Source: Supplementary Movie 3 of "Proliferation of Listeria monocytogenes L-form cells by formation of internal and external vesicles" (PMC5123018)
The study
L-forms are bacteria that live without a cell wall. The authors use a stable L-form derived from L. monocytogenes strain EGDe, which can grow in liquid culture, soft agar and agar plates, and study how such cells multiply, using live imaging, micromanipulation, fluorescent reporters and an inhibitor of the division protein FtsZ.

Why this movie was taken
It is part of the basic live-imaging description of growing L-forms. Cells from a 1-3-day-old liquid culture were spun gently onto a glass-bottom dish, overlaid with soft-agar growth medium to limit passive motion, and filmed at 32 °C. It is a single greyscale panel, apparently phase contrast (cells dark), with no fluorescent marker or drug mentioned. At the start there are two L-form cells connected by a thin strand, presumed by the authors to be membrane-like material. The printed clock runs from 0 to 600 min; about 301 distinct images suggest one every 2 min (inferred). No scale bar is visible in the frames supplied.

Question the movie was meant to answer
What happens to the two cells and the strand material over 10 h of incubation?

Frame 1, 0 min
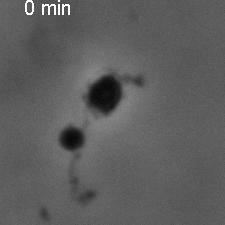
These two *Listeria* cells live without the peptidoglycan wall that normally makes the bacterium a rod and guides FtsZ-dependent division. Each is bounded only by its fluid membrane, so its shape depends on membrane area relative to volume, on osmotic balance and on whatever pulls or presses on it. In other L-forms, such as those of *Bacillus subtilis*, surplus membrane synthesis lets cells bleb, tubulate and split without FtsZ. Here the film asks whether such cells grow over 10 h, and whether the thin strand material retracts, breaks, stays inert or gives rise to new bodies.

At the start both cells look intact, with the dense, dark interior expected of retained cytoplasm. The smaller cell is nearly spherical, as membrane tension would favour. The larger is angular with small protrusions along its edge, perhaps from local membrane excess, tethering or pressure from the agar. Only a faint, interrupted trace links them. Clearer strands run from the larger cell to a small terminal body and from the smaller cell, away from its partner, to a beaded tail ending in a denser clump. The strands are probably membrane tubes, but one frame cannot show whether they or their swellings hold cytoplasm or DNA, or whether they arose by growth or by stretching during preparation.

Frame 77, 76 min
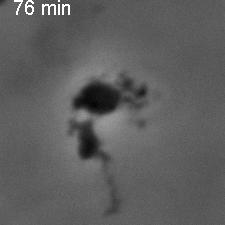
Both cells are losing their compact shapes, as expected if membrane area is outpacing volume so that tension no longer holds them round. The smaller cell is pointed at 16 to 20 min, round again at 24, puts out small buds by 38 min, then turns angular and stretches into a wedge lobed toward its partner. The larger cell's edge protrusions come and go, and only in the last 12 min does it become clearly oval, with a lobe facing the smaller cell. Surplus lipid synthesis is the likely driver, though water loss or pulling through the strand could contribute; both interiors stay dense, which argues against lysis.

The strand between the cells is real and persistent: from 4 min a thin thread spans the gap, it bears a bead beside the smaller cell at 46 to 52 min, and it is thicker and beaded by 66 to 72 min. Membrane feeding into the thread would fit, though it may only have come into focus. The larger cell's single terminal body meanwhile becomes a cluster of several, some now dark, through budding, filling or gathering of loose fragments. The tail bends and swings but stays attached, so it is flexible. No cell has divided yet, and the bright spot between the cells could be a pale vesicle or just phase halo.

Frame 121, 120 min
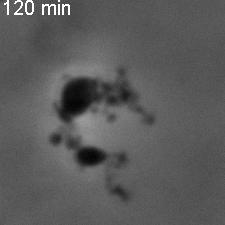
The smaller cell appears to be pinching off part of itself into the strand that joins it to its partner, by an irregular neck instead of a septum at midcell. By 82 to 84 min a rounded body lies between the cells, touching both at 84 min, and at 92 min it and the smaller cell resemble a dumbbell. The body then stretches and bends, and looks separate at 112 min, but by 114 to 118 min it is part of a beaded chain running from one cell to the other; at 120 min two small bodies lie there, one dark and one fainter. The material therefore stays linked, so this is an incomplete division or a swelling of the connecting strand. The bodies' darkness suggests enclosed cytoplasm, but neither DNA content nor viability can be judged.

Excess membrane would make such necks easy to form. The larger cell changes outline within minutes, too fast for lipid synthesis alone, so existing membrane is probably being redistributed, or the cell is turning. Its centre is paler inside a dark rim at 82 to 86 min, from an internal vesicle, a thinner centre or focus, and is dense again by 88 min. Its attached cluster has become a branched, beaded array, with strands appearing elsewhere on its edge. The tail is shorter and knotted, consistent with retraction or folding. Net growth is not yet clear. The bright spot did not persist, so halo or a transient gap is likelier than a stable vesicle.

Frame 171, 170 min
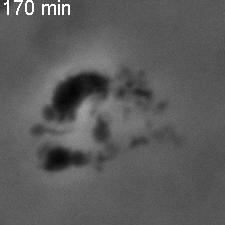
The larger cell is using excess membrane to bud and to elongate, both reversibly. It is drawn out and curved at 132 min, then from 144 to 160 min is compact with a round bud; the bud is drawn out on a stalk at 162 min and round again at 164 to 166 min. At 168 min the cell is a lobed mass, and by 170 min it is a bent sausage with no distinct bud, which may have been reabsorbed or moved out of view. Bending without rounding up implies low membrane tension. That last switch takes only 2 min, so it is redistribution of existing membrane or the cell turning, not new growth.

The smaller cell is a short rod at 132 to 140 min, then buds reversibly: a bud on its tail side at 144 min merges into a wedge at 162, and a knob is there again at 170. Small bodies remain strung on a beaded strand between the cells at 128 to 152 min, so the cells are still linked. The tail re-extends as a beaded line, favouring folding over retraction. A sizeable dark body lies between the cells only at 170 min; as a similar blob passes well outside the cells at 168 min, drifting material is the likeliest explanation.

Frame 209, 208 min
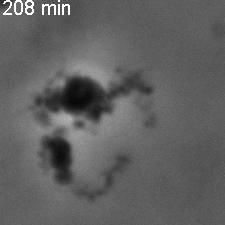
The larger cell reverses its elongation. The sausage shortens into a wedge by 176 min and a triangle by 184, then becomes a nearly round body by 188 to 196 min, ringed with buds and short strands. By 208 min it is oval, with a knobbly arm on one side and a lobe facing its partner. Rounding while buds multiply fits surplus membrane passing from the main body into small protrusions, leaving the body tauter, though an elongated cell turning end-on could look similar. A paler centre at 202 to 204 min, like that at 82 to 86 min, could be an internal vesicle, a thinner centre or a focus effect; it is gone by 208 min.

The smaller cell also cycles, from short rod to spindle, to round, to elongated again, while keeping its tail-side knob. The tail bends sharply yet stays attached there, so it behaves as a flexible tether. The dark body between the cells is gone by 172 min and similar bodies pass elsewhere to 184 min, confirming loose drifting material. No clean division is visible.

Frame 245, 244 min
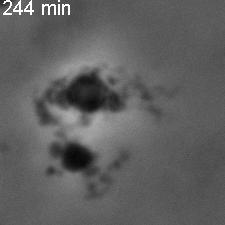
The smaller cell has gone from budding reversibly to holding a compact body that enlarges. It rounds up from a rod within about 6 min, too fast for new synthesis, and apart from a brief oval phase at 220 min stays compact to 244 min, with surplus membrane probably held in side buds and strands. Its projected area rises from about 1.2 times its starting value at 216 min to about 1.7 times at 240 min; growth is likely to contribute, although turning could add to this. A bud persists on its side away from the tail.

The smaller cell now also bears a second thin strand, traceable to the cell at 224 min on the side away from the original tail, which continues separately. It may be newly drawn out or may have come into focus.

The larger cell is nearly spherical with two distinct round buds at 226 min, then angular again, so its partition of membrane remains reversible. Its paler centre recurs at 214, 238 and 244 min: an internal vesicle is possible, though focus or cell thickness could also explain it.

Beaded material from the larger cell reaches almost to the smaller one by 232 to 238 min, then shows a gap, from breakage, retraction or defocus. The tail folds into a knotted loop. No body is clearly released.

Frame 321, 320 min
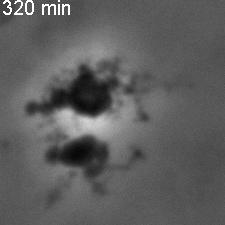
Both cells now hold more material than at the start, so growth is becoming a better explanation than redistribution alone. The smaller cell's projected area is about twice its starting value through most of 252 to 320 min, although orientation and merging buds make it vary. The larger cell seems to put surplus membrane, and probably some cytoplasm, into attached beads while its body stays compact: it is spindle-shaped at 256 min, rounded by 268 min and compact to 308 min, then angular again. On its side away from the original tail, loose beads become a chain of three or four darker bodies by 308 to 320 min, by filling, membrane growth or gathering into focus.

Beaded material nearly spans the gap between the cells from 256 to 282 min, but the chain points outward by 296 min, so any link was temporary or left focus. The smaller cell gains a paler tail-side lobe at 268 min, has buds at both ends by 308 min, and is elongated with a curved lobe at 320 min. Its original tail straightens to a dark terminal bead, blurs, then reappears; its second strand, beaded at the tip, is separate.

The larger cell's pale centre is sharpest at 308 min, almost as pale as the surrounding medium, strengthening the case for an internal vesicle, though it fades by 320 min. No bead is clearly released.

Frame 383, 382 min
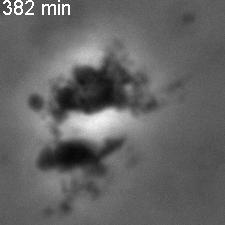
The larger cell is giving up its single compact body and becoming a cluster of lobes, the most extensive remodelling so far. It is round with a pale centre inside a dark rim at 330 and 340 min, supporting an internal vesicle or a thinner centre. By 352 to 360 min it is paler, mottled and spread out, then by 372 to 382 min it is dense again but subdivided. That recovery argues against lysis; multiple budding or vesicles forming inside would fit, though overlapping beads and focus shifts could mimic both.

The end bead of its outward chain is round and apparently separate at 332 to 342 min, swings toward the smaller cell by 356 min, abuts the chain again at 372 min, and shows a clear gap at 382 min. Returning to the chain after each gap fits a bead on a flexible, often unseen tether better than release.

The smaller cell, with its necked bud, now covers nearly three times its starting area, so it is probably growing. Its original tail shortens into a thick, knobbed arm; the tail's end is seen beside this arm to about 380 min, then can no longer be traced. The cell's second strand persists and bears darker beads. Beaded material around both cells covers more area, making net membrane growth likelier, although spreading would look similar.

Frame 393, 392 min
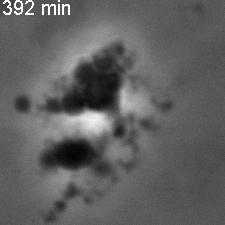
The larger cell is repackaging its membrane into rounded lobes and beads within minutes, so it is probably redistributing existing membrane more than making new. Its main mass becomes denser and the pale patches fade, further evidence against lysis. On the side away from the separated bead, it extends a thick arm by 388 min, which swings toward the smaller cell and narrows by 390 min; at 392 min a thin stalk and a dark bead lie there, with looser beads curving toward the partner. A tube pearling into beads would fit, though rotation or a focus shift could contribute.

The outer bead comes close to the cluster at 384 min, then moves farther out, in line with a re-formed row of lobes and a faint speck between. That again favours a flexible tether over release.

The smaller cell's dark arm shortens into a rounded lobe by 388 to 390 min, with a paler lobe beside it. The first is only faint at 392 min, which may be defocus, so it need not have been reabsorbed. Nearby beaded strands straighten into a line, while the dense body hardly changes.

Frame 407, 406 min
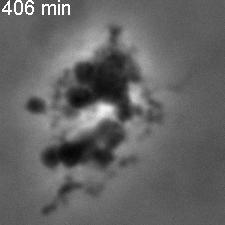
The smaller cell is now breaking up its compact body into lobes, much as its partner did from about 352 min. Its dense oval narrows as a round bud sharpens at one end. At the other, two lobes grow out from 394 min, one dark and one paler, the latter swelling into a rounded body by 404 to 406 min. Because the core shrinks as the lobes enlarge, existing membrane and cytoplasm are probably being shared out, though net synthesis may contribute. The paler lobe may be thinner, less filled or out of focus.

The larger cell's lobes also round up, two becoming distinct by 404 min, while a beaded stalk extends away from its partner. Its arm toward the smaller cell thickens again by 400 min and ends near the new pale lobe, but no fusion is visible.

A fine thread links the outer bead to the cluster at 400 min, and the bead then moves inward, strengthening the tether reading. Neither cell has clearly released a daughter.

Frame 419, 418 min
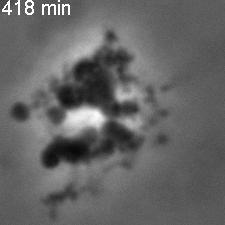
The smaller cell is reshaping its surplus membrane from a lobe into a tube-like arm. The pale, rounded lobe of 406 min is oval at 408 min, then narrows into a darker, curved arm by 410 min, forks at 412 min and is a thick, knobbly branch by 418 min. A change completed within 2 to 4 min points to redistribution of existing membrane and cytoplasm, so that lobe was not the start of a stable daughter. Its darkening makes a thin or defocused lobe likelier than an empty one. The dense core keeps its end bud throughout.

The branch now meets or overlaps the larger cell's arm, but phase contrast cannot separate contact from fusion. The larger cell's far edge loosens from a solid mass into small beads, and a round, paler body appears beside its lobes at 418 min. The outer bead shifts outward roughly with the cluster, again fitting a tether. More scattered beads lie beyond the arms; some look isolated, though fine links could be unseen, so release remains unproven.

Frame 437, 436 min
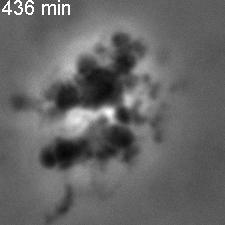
The larger cell is sorting surplus membrane into rounder, denser beads around its core, as low-tension membrane tubes do when they pearl. Its arm toward the smaller cell shows this best: a bead at 428 min is replaced by a tapered arm at 430 min, then a dark round body sits at the tip by 432 min and looks almost detached at 436 min. Reversal within 2 min implies flow of existing membrane and contents, or partly rotation, so this gap is weak evidence for release. A lobe on the opposite side rounds into a bud at 428 to 432 min, then blends back toward the core, while the far-edge beads become fewer, larger-looking and darker by 436 min, through filling, merging or a focus shift.

The smaller cell's branch gathers into a dark, rounded lobe, with its core and end bud intact. A paler gap now separates it from the larger cell's arm, giving no support for fusion. A thread to the outer bead shows at 424 and 432 min, and scattered beads now look strung in a curved line, both favouring continued attachment.

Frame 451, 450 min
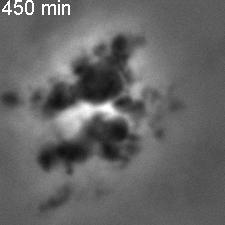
The larger cell is drawing its core into a rounder, tauter body while holding surplus membrane in surrounding buds. The core is slanted and elongated until 444 min, then nearly round with a smooth partner-facing edge by 448 min; a switch within 4 min fits membrane flow, or partly turning. Its lobe nearest the outer bead divides into two beads by 440 min and blends together again by 448 min, so this pearling is still reversible. The outer bead sits farther out by 450 min, with a smaller bead now in the gap, as expected of a stretched, beaded tether.

The arm-tip body near the smaller cell persists and becomes a doublet. A bright gap separates it from the core, but halo could hide a thin neck, so release remains possible but unproven.

The smaller cell is passing more of itself into its partner-facing lobes. Several lobes are distinct by 444 to 448 min, and a pale cleft marks them off from the dense core at 440 min, though contact elsewhere persists; meanwhile the core narrows. Its end bud persists, and its second strand keeps swinging. Redistribution explains these changes; they do not by themselves show growth.

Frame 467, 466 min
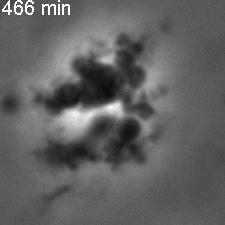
The larger cell gives up its rounded core again, so that tautness was temporary and its membrane still exchanges freely with the surrounding lobes. The core stays nearly round until 460 min, with a paler centre at 456 min, then by 464 min is angular with a flattened partner-facing edge. It abuts the lobe nearest the outer bead across a faint boundary, which is lost by 466 min. Flow through a widening neck, or re-fusion, would fit; overlap after turning could look the same. Meanwhile a plump, round bud becomes distinct among its far-edge beads.

A dark stalk joins the core to the arm-tip doublet at 456 min, so the gap at 450 min probably hid a neck and was not release. The outer bead stays put as the intervening bead draws back toward the cluster, leaving its tether unseen.

The smaller cell's partner-facing lobes sharpen into one dense, round body by 464 min, still touching its neighbours. Its core and end bud blur at 466 min, probably from defocus. Its second strand straightens and reaches the core at 460 min, confirming attachment.

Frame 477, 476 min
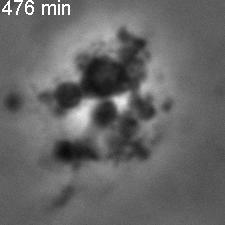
The smaller cell is parting from the lobes it put out toward its partner. From 468 min a pale gap opens between its core and those lobes, and one pale lobe moves across to lie almost against the larger core, where it is a dark sphere by 474 to 476 min, through filling or coming into focus. This looks like division by irregular budding, but fine links along the base of the gap could persist, and fusion with the larger cell is not shown. The sphere's dense neighbour loses definition, so material could be shifting between them. The smaller cell's core sharpens again, supporting defocus at 466 min, and its second strand remains attached.

The larger cell partitions its contents again into a round core and a round side body, the form low-tension membrane takes when lobes tighten around a narrow neck. The lobe nearest the outer bead is distinct again by 468 min and nearly spherical at 476 min, still abutting the core; so quick a return favours an open neck or overlap over re-fusion. The core rounds up by 474 min with a paler centre inside a dark rim, from a recurring internal vesicle or a thinner centre. The plump far-edge bud loses its outline by 472 min among slender, beaded branches, so it was not yet a stable daughter.

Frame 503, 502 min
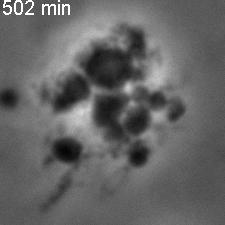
The lobes shed by the smaller cell, with beads from the larger cell's arm, are consolidating into several dense, cell-like bodies between the two cells. The sphere beside the larger core enlarges fairly steadily, becoming broad and angular by 498 to 502 min, while its neighbour changes from a vague lobe into a plump, rounded one. The larger core stays round without obvious shrinkage, which favours net growth, but such rapid enlargement probably includes inflow through necks or merging of lobes, and focus may add to it.

The sphere abuts the larger core at 484 to 488 min, when contents could have passed, but a pale line separates them by 502 min. Nearby, the beaded arm resolves into three bodies in a row, and another dark sphere sharpens beyond them, as pearling would produce. None is clearly released.

The smaller cell loses its last side lobe and is a compact oval by 492 min, less than half its area at 384 to 420 min, because its lobes have gone to the bodies between the cells; its second strand remains attached. A wide gap, crossed at most by faint threads, now separates it from the cluster. The larger core's pale centre persists, while its round side body becomes slanted and lobed, so that form was temporary.

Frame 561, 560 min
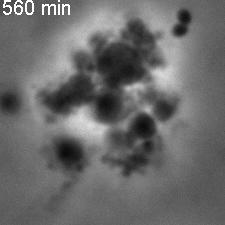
The bodies between the cells are separating into compact, rounded units and finely beaded membrane. The broad, angular body beside the larger core is drawn out at 512 min, narrows to a wedge at 520 min, and from 532 to 560 min is a dense sphere as its paler extension fades. Its earlier enlargement therefore probably included merged lobes, weakening it as evidence of growth. Its neighbour also becomes a dark sphere, stretching briefly, while the sphere beyond gives way by 520 min to a lasting cluster of small beads, through pearling or rearrangement in depth.

The larger core deforms, then rounds up with more distinct buds around it, without obvious shrinkage; that still allows net growth. It again abuts the new sphere, so separation is unproven. The outer bead, with no thread to the cluster visible, is larger and denser than when it first stood apart, so it is either growing alone or filling through an unseen tether.

Sharp doublets pass outside the cluster at 540 to 544 and 560 min, as similar bodies did between 482 and 508 min; they are probably free drifting cells or fragments, not daughters shed here. The smaller cell blurs into a dense centre with a pale fringe, probably partly defocus, since its second strand fades too.

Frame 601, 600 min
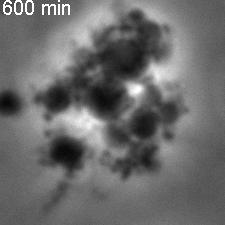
The bodies between the cells are maturing into a cluster of dense, cell-like units, while much of the membrane stays as fine beads. The thick arm nearest the outer bead pearls: a round body forms at its tip by 580 min and persists to 600 min, with finer beads leading back to the core. The sphere beside the larger core broadens gradually from about 580 min, and its neighbour, more isolated, enlarges by about a fifth. Because the larger core shows no matching shrinkage, net growth is plausible, though inflow through necks, merging or focus could contribute. A far-edge bud, round at 572 to 580 min, blends back into its neighbours, so some partitioning remains reversible.

The smaller cell is denser and broader, regaining area after shedding its lobes, partly from refocusing, and keeps its second strand. The outer bead is about half as wide again as when it first stood apart, still without a visible thread. The doublet passes along the cluster's flank at 578 to 590 min and disappears, so it is drifting material.

Over 10 h the dark area of the two cells and their strands has increased roughly four- to fivefold, into many bodies, favouring growth by budding and pearling. Independent, DNA-containing, viable daughters remain unproven.

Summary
These wall-less *Listeria* are bounded by a fluid membrane, so membrane area, volume and tension set their shape. Excess area probably lets them bud, tubulate and bead. At 0 min two compact cells bear thin strands, and a thread joins them from 4 min. By 76 min both have lost their compact shapes. Through about 320 min lobes appear and merge back within minutes, as expected if existing membrane and cytoplasm are redistributed; turning and defocus add to this. A body that looks separate at 112 min is back in a beaded chain by 114 min. Growth underlies this remodelling: the smaller cell reaches about twice its starting projected area through most of 252 to 320 min and nearly three times by 384 to 420 min. The larger cell becomes a lobed cluster from about 352 min. The smaller cell becomes lobed by about 394 min, and from 468 min a gap opens between its core and its lobes. By 492 min it has less than half its peak area, while those lobes lie as dense bodies beside the larger core. Several bodies persist to 600 min. Total dark area rises roughly four- to fivefold in 10 h, too much for redistribution alone, so net growth is well supported, though not over each short interval.

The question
The two cells and their strands become a cluster of many bodies. Both cells remain dense and grow while budding repeatedly and often reversibly. The sphere beside the larger core from 476 min can be traced to a lobe of the smaller cell, and other bodies to the larger cell's beaded arms. The fate of the original strands is less clear: the connecting strand swells and beads by 84 to 120 min, the smaller cell's original tail cannot be followed after about 380 min, and a second strand, traceable to that cell at 224 min, stays thin to 600 min. The movie answers partly. The change in form and amount is clear from 0, 208, 406 and 600 min, and the parting of the smaller cell's lobes from 464 to 492 min. It does not show whether any body is fully released, or whether any holds DNA and is viable. Single-plane phase contrast cannot exclude hidden necks or material entering focus.

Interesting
The outer bead becomes about half as wide again and denser by 600 min, although its thread was last clear at 432 min. It could be growing independently or filling through an unseen tether. Confidence in enlargement is moderate, because the frame edge cuts it and focus changes. In another movie of this study, bleaching one L-form cell dims a neighbour joined to it through small bodies, so such links can carry cytoplasm. Bleaching GFP in a bead like this one, with membrane and DNA dyes and isolation by micromanipulation, would test independence.

Strands have unequal fates: the smaller cell's second strand stays thin for over 6 h while beads on the larger cell's arms become dense bodies. Tubes may differ in access to cytoplasm or DNA. The difference is fairly clear, its cause unknown. Tracking cytoplasmic GFP and a nucleoid label in three dimensions would test it.

The larger cell's centre repeatedly pales inside a dark rim, weakly at 82 to 86 and 202 min, most strongly at 308 to 344 min, and again at 456 to 476 min. This could be an internal vesicle, perhaps a second site for surplus membrane; *Listeria* L-forms do form internal vesicles, only some of which are metabolically active (PMC3368840). Confidence is low to moderate, since thickness or focus could mimic it. Confocal stacks with a membrane dye and an excluded medium tracer, or electron tomography, would distinguish these.

